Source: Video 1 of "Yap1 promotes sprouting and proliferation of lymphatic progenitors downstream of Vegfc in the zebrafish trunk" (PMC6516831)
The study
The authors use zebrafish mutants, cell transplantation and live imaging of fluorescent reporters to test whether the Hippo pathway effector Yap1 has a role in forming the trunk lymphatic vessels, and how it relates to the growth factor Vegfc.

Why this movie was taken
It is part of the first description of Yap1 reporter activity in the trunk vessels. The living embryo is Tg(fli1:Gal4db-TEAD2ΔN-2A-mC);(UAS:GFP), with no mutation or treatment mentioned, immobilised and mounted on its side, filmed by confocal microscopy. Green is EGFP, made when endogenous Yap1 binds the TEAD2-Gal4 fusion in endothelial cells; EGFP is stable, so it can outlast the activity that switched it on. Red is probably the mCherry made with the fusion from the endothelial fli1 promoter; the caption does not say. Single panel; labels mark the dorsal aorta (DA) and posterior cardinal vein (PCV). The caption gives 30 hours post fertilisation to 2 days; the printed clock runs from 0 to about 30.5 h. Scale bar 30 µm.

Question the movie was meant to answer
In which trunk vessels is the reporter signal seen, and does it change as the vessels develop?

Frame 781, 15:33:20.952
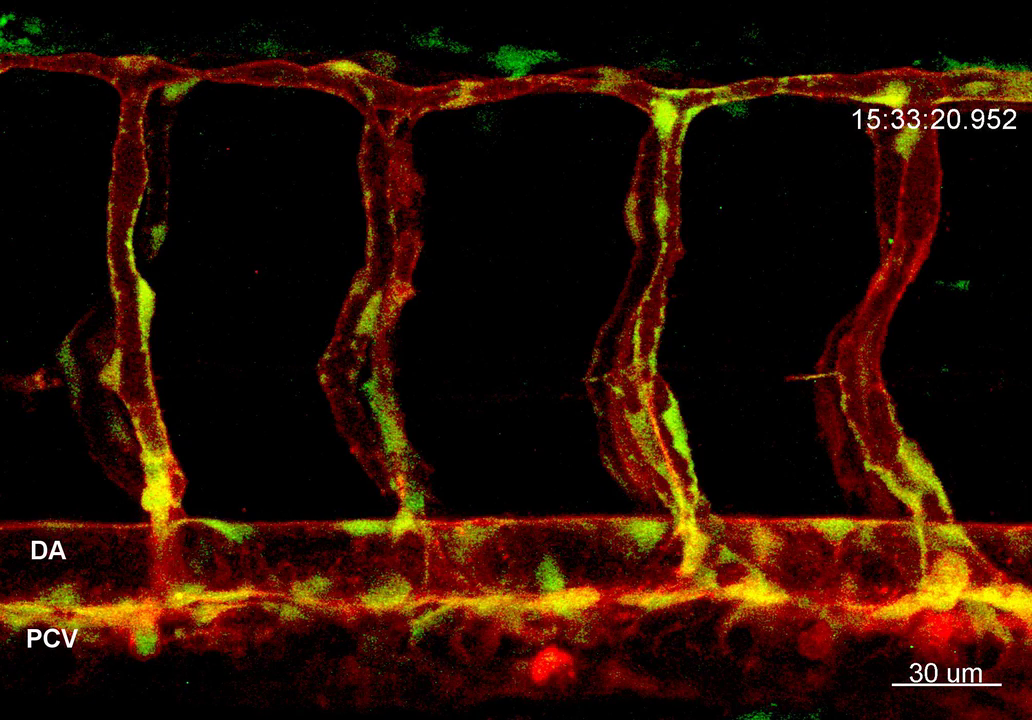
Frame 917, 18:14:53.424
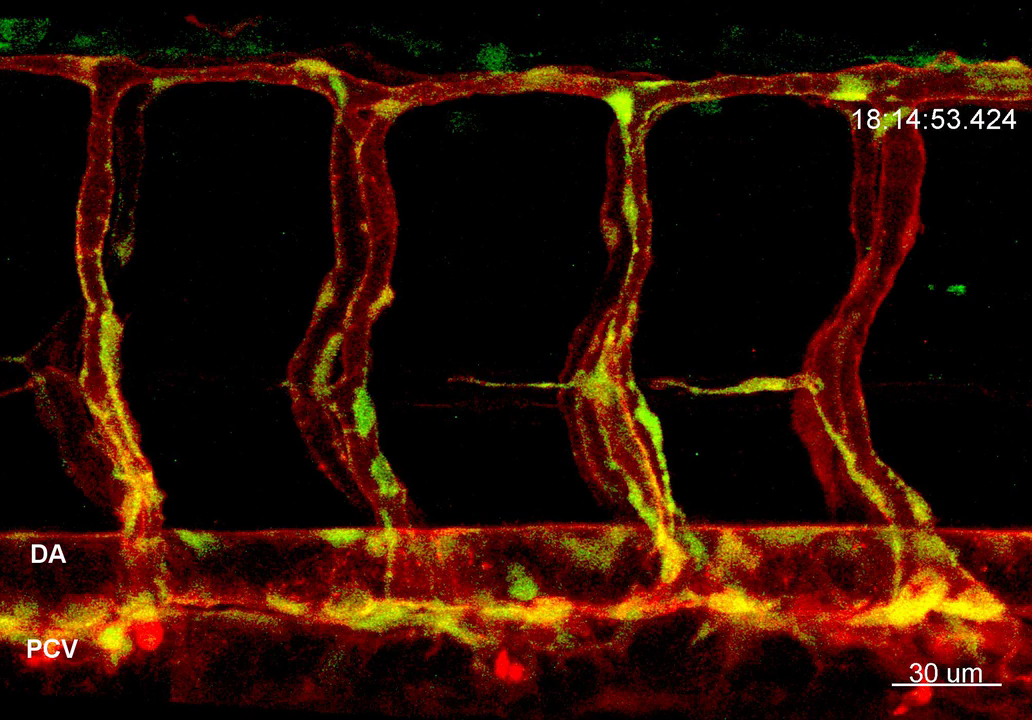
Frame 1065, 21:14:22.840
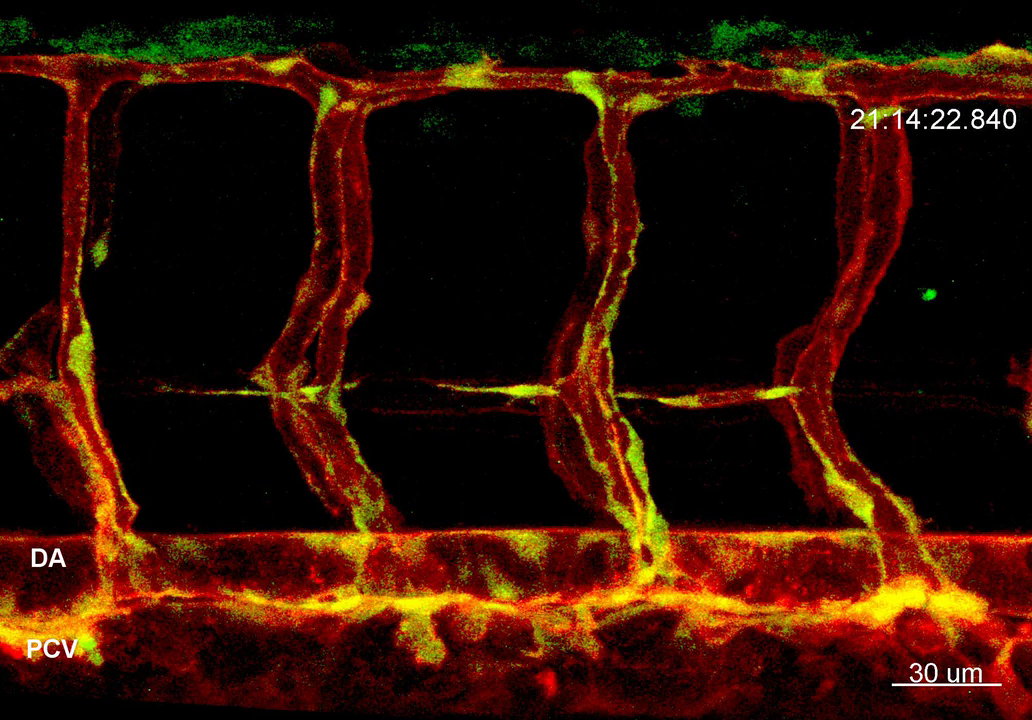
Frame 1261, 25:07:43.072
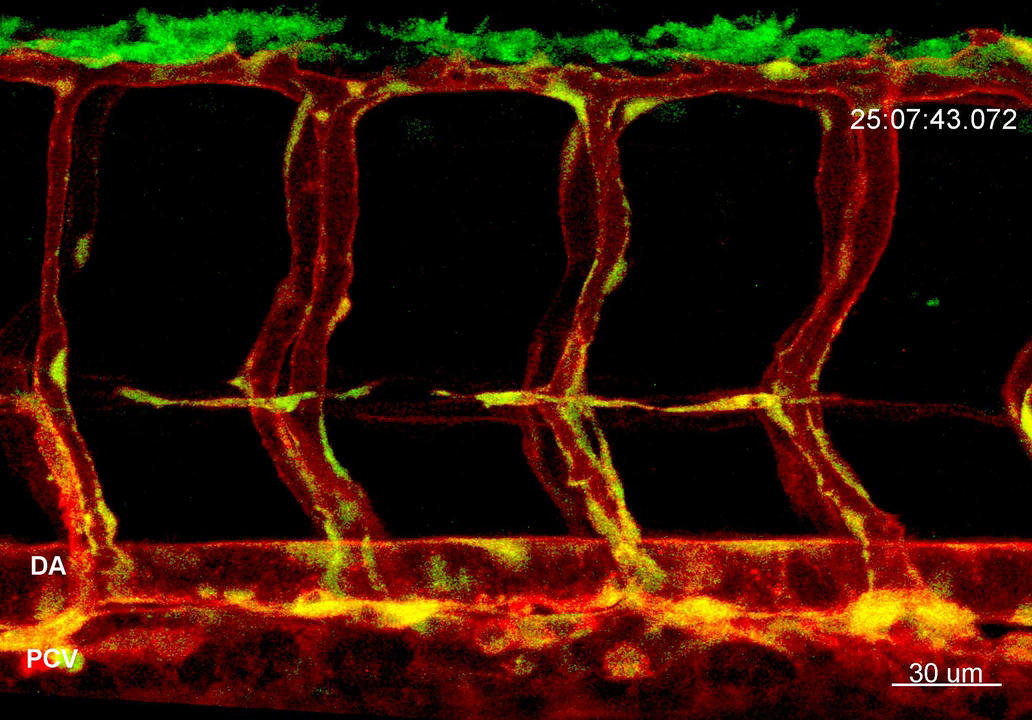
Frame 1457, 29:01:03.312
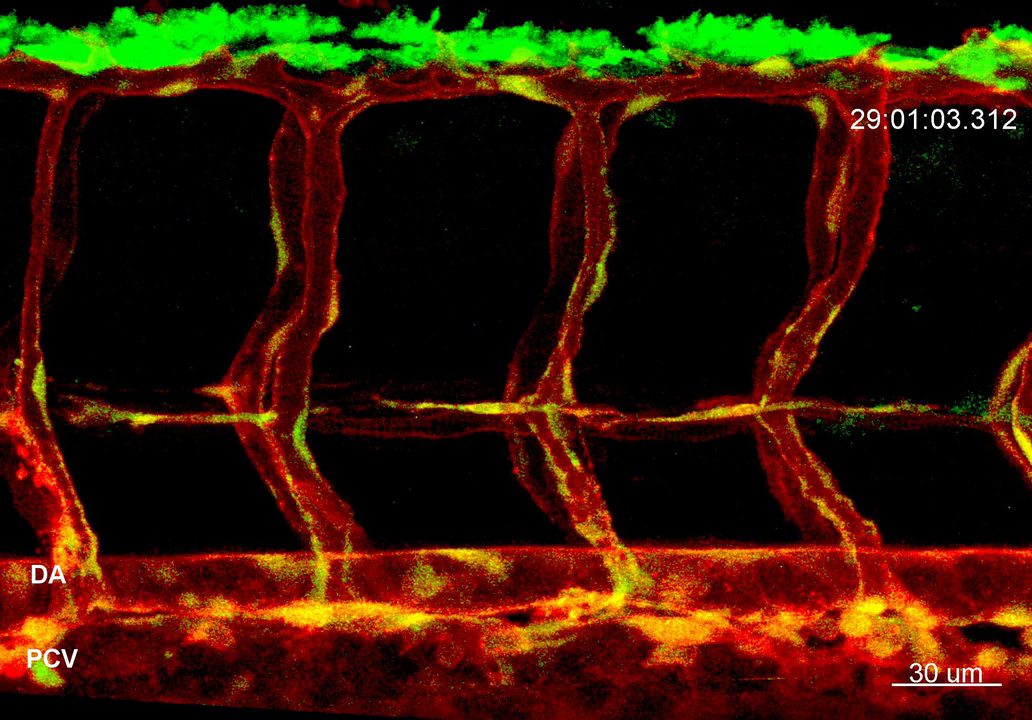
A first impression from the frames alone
One EGFP-high entering cell may give both a lymphatic precursor and a vessel-wall cell after dividing inside the intersegmental vessel. An EGFP-high cell rises into the third segment, compacts at about 17:21 (frame 876) and appears as two bodies by 18:14 (frame 917). The upper body lies beside the new myoseptal strand from frame 963. The lower body stays in the vessel, and an EGFP-rich cell later lies just below the exit point (frames 1357-1489). In zebrafish, bipotential precursors are known to divide with unequal fates under Vegfc, mainly described in the vein. A fate-splitting division inside the segment would place the decision later. Lineage is inferred, and the other flank's vessel overlaps here.

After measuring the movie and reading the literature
Vessel cell seems to divide; lymphatic link unproven
In one zebrafish embryo, one bright cell that climbed into a trunk vessel appears to divide in two by an already described route that briefly closes the vessel bore, but the nearby lymphatic strand first shows beside a different cell in an overlapping vessel, so the movie does not show one daughter becoming lymphatic and the other vein.

The first reader proposed that one EGFP-rich cell divides inside the third intersegmental vessel and yields a lymphatic precursor and a vessel-wall cell. What cannot be tested here comes first: without a z-stack, nuclear label, lineage mark or Prox1, neither sisterhood nor fate can be established. This is one event in one vessel of one embryo. The division is likely; the fate split is not supported.

EGFP-positive material bridges the aorta under this segment from about frame 526, and a bright cell then extends up the vessel. At 826-856 it surrounds pockets of lumen. At 871, for a single 18 min time point, the lumen vanishes and the cell is one dense spindle; by 901 there are two bodies with lumen between. One 2593 px body becomes bodies of 869 and 719 px with similar mean EGFP (144 and 127), with little saturation, although total EGFP is not conserved. This matches the published division of unicellular intersegmental cells, in which rounding collapses the lumen and it re-opens between the daughters.

The lymphatic link depends on the upper body lying beside a strand at the myoseptum. A left-hand vessel, perhaps the other flank's, overlaps here. It holds its own EGFP-positive cell from frame 646, which reaches the myoseptum by 931-946, and a thin strand leaves that vessel at 886-916. After the strand thickens at 961, its base and the upper body are separate objects in 7 of 9 time points to 1081. As the upper body later fades, signal grows on the vessel edge just below it, while strand and base change little. The simplest reading is that the upper daughter slid down the wall. The 'cell below the exit' is this edge body, joined at 1306-1351 by the base body.

Several measurements cut the other way. From 946 to 991 upper-body signal halves (101 to 52) while strand and left arm rise (43 to 141 together), as a transfer would look, though the gain is twice the loss. The two touch at 1006, 1081 and 1096. The edge signal falls back to 70 by 1396, so both daughters staying in the wall is only about 0.6 likely. A contribution to the strand is left at about 0.1.

Neither of two other movies opened shows a fate-splitting division in a segment, but neither is a strict test. The source paper uses this movie for reporter location and warns that EGFP is stable; its Figure 1 shows no lineage. Divisions of sprout cells have been counted before. What is secure is already known.

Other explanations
1. Fate-splitting division (upper daughter founds the strand, lower stays), about 0.12. For: closeness, contact at 1006, 1081 and 1096, and the fall of upper ROI (101 to 52) with the strand's rise at 946-991. Against: thin strand at the left vessel by 886 beside an older EGFP-positive cell; 7 of 9 later time points show two separate objects.
2. Upper daughter adds only to the rightward process, about 0.07. For: a tip appears at 1036-1066 beside it. Against: that tip is continuous with the strand base at 1141-1156 and later retracts, while a wall body remains.
3. No division: two neighbours pressed together by lumen collapse, then parted, about 0.15. For: no nuclear marker; a separate base patch at 826-841; EGFP total not conserved. Against: one upper mass at 841-856, and a base patch persists besides the two bodies at 901-916.
4. Splice or display artefact: unlikely; regular repeats, at most 44 saturated pixels. Projection overlap is the real limit.
Figures overlap and need not add to 1.

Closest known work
Nearest, PMC4610218 (Aydogan 2015; opened, passages read): dividing stalk cells in unicellular zebrafish intersegmental tubes (n=10) round up, collapse the lumen in the plane of mitosis and re-inflate it between daughters; multicellular segments keep the lumen (n=25). Same: compaction, lost lumen, two bodies. Differs: actin and junction markers, primary sprouts; here a Yap reporter and a segment joined by material from the vein side. Left as new: nothing secure beyond one more likely example, in that setting.
PMC7904002 (Vash1; opened, passages): counts nuclear divisions in secondary sprouts from emergence to resolution of the three-way connection, 30-70 hpf, and says bipotential precursors divide during secondary sprouting into venous and lymphatic daughters. Differs: in the passages read no single sister pair is followed to PL and wall.
PMC8205915 (Grb2b; opened, passages): restates unequal Prox1a division in the PCV about 32 hpf (Koltowska 2015, not found in the searchable set, known only through citing papers).
PMC6737902 (Geudens 2019; opened, passages): secondary sprouts remodel the ISV to vein or reach the myoseptum.
PMC6516831, the source (opened).

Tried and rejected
First inspected the wrong (next caudal) vessel. The right-edge kymograph was contaminated above y=420 by the strand, so ROIs were used; these were placed by hand, so small differences carry little weight. Segmentation merged strand and left-vessel cell in several frames; the component at (303,389) in 976 is not the strand alone. EGFP level as a sign of unequal fate rejected: sisters are near equal and EGFP is stable. Video 4: a lyve1-positive sprout nucleus rises to the segment and settles at the myoseptum at about 151-251, with no division that could be scored as PL plus wall. Video 3: PLs and wall nuclei already in place. Further searches gave no closer paper.

